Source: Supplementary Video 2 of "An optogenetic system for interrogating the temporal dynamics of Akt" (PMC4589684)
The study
The authors build a light-controlled version of the kinase Akt from the plant blue-light-responsive partners CRY2 and CIB1. The Akt kinase domain is fused to the light-sensitive part of CRY2 (CRY2-Akt), and the CIB1 N-terminus carries a membrane-targeting myristoylation sequence (Myr-CIBN). They use it to control and model Akt activity in cultured cells.

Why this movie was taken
It is part of the basic characterisation of the tool, using local rather than whole-cell light. A HEK293 cell expressing Myr-CIBN and CRY2-Akt is filmed by confocal microscopy in a single panel. Red is taken to be CRY2-Akt labelled with mCherry; Myr-CIBN is not shown in this channel. The white square is taken to mark the region given 440-nm laser light for 1 s; the exact moment of the light is not stated. The printed clock, apparently min:s, runs from 00:00 to 03:10 over 150 frames (about 1.3 s per frame). The length of the white scale bar is not stated for this movie.

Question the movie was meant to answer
Does the distribution of CRY2-Akt in the cell change after light is given to one small region, and if so where, when and for how long?

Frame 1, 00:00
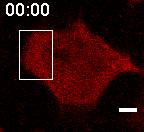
This HEK293 cell carries a two-part, light-driven switch for Akt. Normally Akt reaches the plasma membrane when its PH domain binds PIP3 made by PI3K, and there PDK1 and mTORC2 phosphorylate and activate it. Here CRY2-Akt takes a different route. Blue light excites the flavin in CRY2, which then binds CIBN, held at the membrane by its myristoyl anchor and invisible in this channel. In other work this recruitment takes under 10 s and reverses in about 5 min (PMC5309899), while the light used to image mCherry barely excites CRY2. Lighting only the boxed lobe asks whether capture stays local: membrane-bound complexes should diffuse slowly, but excited CRY2-Akt still free in the cytosol could spread before it binds.

For now CRY2-Akt looks mostly unbound. Its mCherry signal fills the cytoplasm as a grainy haze, with no bright rim at the edge inside or outside the box, as expected for a soluble protein in the dark state. A large, somewhat dimmer oval in the middle is probably the nucleus, which CRY2-Akt also enters but at a lower level; the boxed lobe is mostly the brighter cytoplasm beside it. A darker patch within that oval, next to the box, is probably a nucleolus. The tapered end is brightest, already before any recruitment, perhaps because the cell is thicker there. The signal reports location, not kinase activity.

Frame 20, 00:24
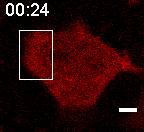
CRY2-Akt is still behaving as a soluble, mostly unbound protein. Over these 24 s its signal stays a grainy haze through the cytoplasm, and neither the lobe's edge nor the membrane elsewhere gains a steady bright rim. Most small bright patches come and go between frames and are probably noise, although one faint spot just outside the nucleus recurs in the same place and may be a real vesicle or organelle.

CRY2 binds CIBN within seconds of blue light in other work, so the simplest guess is that the 440-nm pulse has not yet been given, although weak recruitment could hide in this noise. If so, this stretch serves as a dark baseline: repeated mCherry imaging alone is not visibly driving CRY2-Akt to the membrane, and the whole-cell signal holds steady, so there is no measurable bleaching.

The dim patch beside the box recurs in the same place within the dimmer nuclear oval, which supports a nucleolus that takes up little CRY2-Akt rather than a vacuole in the cytoplasm.

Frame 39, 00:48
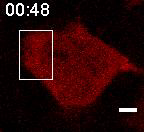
CRY2-Akt still shows no capture at the membrane of the boxed lobe. The lobe's outer margin stays dim and soft, and its brightest signal lies inward from the edge, as expected for soluble protein filling a lobe that thins at its border.

The lower edge and the flank leading to the tapered end look brighter than the middle of the cell, as a broad band rather than a thin rim. This band was present from the start and has not strengthened; it is the cytoplasm that surrounds the large, dimmer nucleus, not recruitment. Cytoplasmic levels in the lobe and far flank are the same as in the first 24 s, so the pulse has probably still not been given.

The dark nucleolus-like patch persists within the nucleus. The lobe is not quite still: its upper corner has crept outward by about 1 µm since the start, if the bar is 5 µm, so some edge movement is already going on before any light.

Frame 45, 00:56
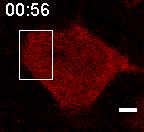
CRY2-Akt remains spread through the cytoplasm, with no visible capture at the membrane in these 8 s. Within the boxed lobe its signal becomes somewhat more even at 00:56, but no brighter at the outer margin, so I would not read this as protein moving. Real capture should show as gain at the edge together with loss just inside, and it should persist, because CRY2 stays bound to CIBN for minutes in other work.

The band along the lower edge and the flank near the tapered end keep their earlier brightness, as cytoplasm around a dimmer nucleus would. The nucleolus-like patch beside the box also persists. The lobe's cytoplasm stays near its starting level, so this is most likely still dark baseline, now about a minute long and stable enough for a later change to stand out.

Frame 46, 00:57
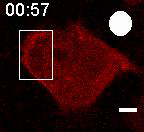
CRY2-Akt is now being captured at the membrane of the boxed lobe. A white disc, presumably the light-pulse marker, appears at 00:57, and in the same frame the lobe gains a bright curved rim along its outer margin while the cytoplasm just inside loses about 40% of its signal. Gain at the edge with loss just inside points to redistribution: photoexcited CRY2 probably binds Myr-CIBN and empties the nearby cytosol. Bleaching by the 440-nm light is an unlikely cause, because it would not brighten the margin and because the part of the nucleus inside the box keeps its signal. CRY2-Akt in the nucleus presumably sees the same light but has no plasma membrane within reach.

The rim is already clear in one step of about a second. That is plausible because a soluble protein can diffuse a few micrometres in that time and the lobe's cytoplasm is only a few micrometres deep.

A fainter thin edge continues along the membrane just below the box, perhaps from scattered light or escaping excited CRY2-Akt. The flank toward the tapered end gains no comparable rim, and its cytoplasm is still at the baseline level, so recruitment is so far mainly local.

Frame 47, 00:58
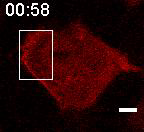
CRY2-Akt stays at the membrane of the boxed lobe after the light marker disappears. The disc is shown in only one frame, which fits a 1-s pulse. The rim outlasting it is expected, because excited CRY2 remains able to bind CIBN after the light ends.

The rim keeps its strength along both the tip and the upper margin, where it looks broader and softer, probably because the thin margin slopes through the optical section. The cytoplasm just inside remains as depleted as at 00:57. Outside the lobe the soluble pool is starting to fall: the lower cell body is already dimmer than before the pulse, while the far cytoplasm near the tapered end has barely changed. This near-before-far order is what diffusion toward an emptied lobe would give.

The thin edge below the box is now clearer and runs toward the lower corner of the cell. Excited CRY2-Akt diffusing out of the lobe before binding could explain this better than bound complexes sliding along the membrane, which should be too slow for 1 s; scattered light remains possible. The flank near the tapered end still forms no thin rim, and its brightness predates the pulse.

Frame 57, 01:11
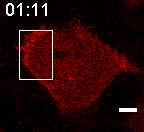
Soluble CRY2-Akt is now redistributing through the whole cytoplasm while the lit lobe's membrane holds, and still gathers, its captured share. The cytoplasm inside the crescent, darkest until about 01:01, partly refills by 01:11. Over the same seconds the cytoplasm on the far side, some 20 µm away if the bar is 5 µm, loses about a quarter of its signal, with a time constant near 9 s; the nearer lower body falls sooner, near 5 s. Unbound protein diffusing from the cell body into the emptied lobe explains the order. The nucleus hardly changes, so general bleaching does not explain the loss, and nuclear CRY2-Akt is not being drained through the pores on this time scale.

The bright band follows the lobe's tip and upper margin throughout and strengthens slightly, as excited molecules still in the cytosol probably go on binding. The thin edge below the box is at its clearest near 01:11. The far flank gains no rim even as its cytoplasm dims, so capture remains mainly local.

The faint spot just outside the nucleus also stands out two to three times more strongly above its surroundings than before the pulse. CIBN on an internal membrane capturing excited CRY2-Akt is a guess that would fit. A short stub has become visible beyond the tip, but the lobe itself does not extend.

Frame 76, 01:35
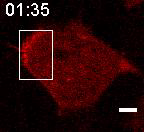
CRY2-Akt is still gathering at the membrane of the lit lobe nearly 40 s after the pulse. Its crescent along the tip and upper margin is brighter by 01:35 than at 01:11, while the soluble pool elsewhere has nearly levelled off: the far cytoplasm has settled at about the level of the nucleus, so the bright cytoplasmic ring seen before the pulse is gone. Late gain without light could come from excited CRY2-Akt that binds slowly or rebinds, from CRY2 molecules sticking to those already bound, or from more membrane entering the optical section.

A thin process reaching outward from the lobe's tip becomes more visible over this interval, faintly from about 01:22 and clearly at 01:35. It grows from the stub seen at 01:11 and is probably a filopodium or retraction fibre. Bound CRY2-Akt would show it well because it is mostly membrane, but movement into focus or new outgrowth remain possible. It does not show that Akt drove a protrusion, and the lobe itself barely moves.

The edge below the box loses about a third of its contrast against the cytoplasm by 01:35, perhaps because weaker capture there is reversing or spreading, although tilting of that edge could add to it. The far flank still gains no rim.

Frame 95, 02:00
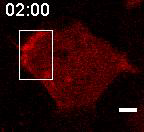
CRY2-Akt remains captured at the lit lobe's membrane about a minute after the pulse, and its total there has reached a plateau. The cytoplasm inside the crescent varies from frame to frame without a trend, so neither fresh capture nor release is evident. Slow CRY2-CIBN dissociation with some rebinding can explain the hold; no light marker appears, and none is needed.

Within the crescent the distribution shifts: the band becomes brightest at the base of the tip process and broadens along the upper margin, while that margin draws inward by roughly half a micrometre. A margin that tilts or folds as it withdraws would stack labelled membrane and brighten it without more binding. This movement is small and similar in size to the creeping before the pulse, so it cannot be credited to Akt.

A second bright spot appears near the lower side of the lobe from about 01:42 and is clear by 01:53. It may be a vesicle, internal membrane or small fold carrying captured CRY2-Akt, alongside the spot outside the nucleus, which persists.

The process at the tip is most distinct around 01:42–01:56, changing angle as a flexible fibre would, and fades by 02:00. The edge below the box continues to lose contrast on average, though it flickers. The far flank still gains no rim.

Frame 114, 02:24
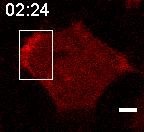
CRY2-Akt is still held at the lit lobe's membrane almost 90 s after the pulse, with release suggested only at the weakly loaded edge outside the box. The tip and upper margin keep their crescent in every frame to 02:24, and its total does not fall. By contrast, the lower edge beyond the box, although still visible at times, now stands only slightly above the adjacent cytoplasm. Capture there was always weaker, so dissociation and spreading along the membrane would erase it first; that edge has also become softer, so some tilt of the membrane could contribute.

The strongest point of the crescent is still where the tip process joined the lobe, and it is brighter than at 01:35, while the process itself is no longer distinct after about 02:05. Membrane of the process folding back or leaving focus could link the two, but this is a guess. The end of the upper arm nearest the cell body fades by 02:24.

The spots outside the nucleus and near the lower side of the lobe persist. The far side's cytoplasm stays at its lowered level and forms no rim, so the exchange that followed the pulse is essentially complete. The lobe's tip has not moved, so sustained recruitment has produced no obvious local protrusion.

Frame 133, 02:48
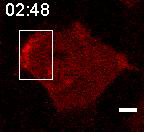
CRY2-Akt is still held at the lit lobe's membrane nearly two minutes after the pulse, without clear release. The upper arm of the crescent looks softer in some frames from about 02:36 and at 02:48, but the tip and the adjoining margin remain as bright as before, and the crescent as a whole loses only a few per cent, within its flicker. Slight tilt of this thin margin, or the first dissociation in the dark, could give such a change; the movie cannot separate them yet.

The lower edge beyond the box is only intermittently visible and on average keeps little of its early contrast. Weak capture there therefore seems to have largely faded while the directly lit membrane still holds, as expected if fewer complexes had formed there.

The lobe's tip stays in place. The spot outside the nucleus keeps recurring and drifts slightly, consistent with a vesicle or aggregate. The tapered end shows a thin process, shorter than at the start, and the far flank still has no recruitment rim.

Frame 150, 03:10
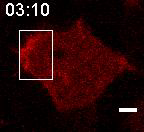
CRY2-Akt is still held at the lit lobe's membrane when the movie ends, about 133 s after the pulse. The whole crescent, upper arm included, stays brighter than the lobe's interior through 03:10, and its total is within a few per cent of the plateau. Its hottest spot, at the base of the former process, has dimmed, so the band is more even; slow release, spreading within the membrane or a change in the margin's tilt could each do this.

Retention this long fits CRY2–CIBN complexes that come apart over about 5 min in other work (PMC5309899), with slow diffusion in the membrane and local rebinding limiting spread. The soluble pool on the far side has not refilled, which also argues against substantial release. The far flank never forms a comparable rim, so one brief pulse produced local and lasting capture, but the movie ends before any clear reversal.

A faint process is again visible beyond the lobe's tip, yet the lobe does not extend. At the opposite, tapered end the thin process is shorter or less in focus than at the start, a change that began before the pulse. Kinase activity remains untested here.

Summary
CRY2-Akt is a soluble kinase fusion until blue light lets its CRY2 part bind CIBN, which a myristoyl anchor holds at the plasma membrane. This replaces the usual PI3K–PIP3 route to the membrane. From 00:00 to 00:56 CRY2-Akt stayed diffuse, brighter in cytoplasm than in the large nucleus, with no rim and no measurable bleaching, so imaging mCherry did not visibly trigger capture. At 00:57, when the presumed light marker appeared, a rim formed at the boxed lobe within about a second and the cytoplasm just inside lost about 40% of its signal, while the nucleus inside the box did not dim. This fits soluble protein binding to nearby membrane, not bleaching. Over the next 15 s or so the lobe partly refilled as the lower body and then the far cytoplasm dimmed by about a quarter: the remaining soluble protein evened out by diffusion. The crescent grew until about 01:35, held a plateau, and was still present at 03:10. A weaker edge just below the box rose with it and then faded. The lobe's tip did not move; its upper margin crept out before the pulse and drew back slightly later.

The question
Yes: CRY2-Akt moved to the membrane of the lit lobe, strongest at its tip and upper margin. The change began at 00:57 and lasted at least 133 s, to the end at 03:10. The frames at 00:00 and 00:56 show the baseline; 00:57–00:58, 01:11, 01:35 and 03:10 show onset, redistribution and persistence. Weaker recruitment reached the edge just below the box, where contrast peaked near 01:11 and was largely gone by about 02:30. The far flank formed no rim. In the companion movie of apparently the same cell under whole-cell light that flank does form one, so it can capture CRY2-Akt and its silence here reflects local activation. How long is answered only partly, because the movie ends before clear reversal; in the companion movie about half the response reverses in 4–5 min, as in other work (PMC5309899). The pulse time is inferred from the marker. Kinase activity is not measured, and there is no CIBN-free control.

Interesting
First, the crescent stays local surprisingly long. A lipid-anchored complex diffusing at, say, 0.5 µm²/s would spread about 10 µm in two minutes. Membrane recruitment strongly promotes CRY2 clustering in other work (PMC5601944), and clusters, rebinding or folded membrane could hold it. I am confident of the persistence, not the cause. Test with a weakly clustering CRY2 mutant and FRAP of both CRY2-Akt and labelled CIBN.

Second, the nucleus keeps its CRY2-Akt while the cytoplasm empties, also in the companion movie, so nuclear protein exchanges too slowly to feed the membrane within two minutes. Confidence is fairly high that it is not drained; slow nuclear export is the likely reason. If nuclear protein excited inside the box reverts before it can leave, that pool is effectively unavailable. Test by adding a nuclear export signal or bleaching the nucleus.

Third, a spot beside the nucleus, faint before the pulse, stands out two to three times more afterwards, and a second appears near the lobe's lower side from about 01:42. CIBN on Golgi or endosomes might capture escaping excited CRY2-Akt. Confidence is low, as aggregation, a membrane fold or focus change is possible. Test with labelled CIBN and organelle markers.

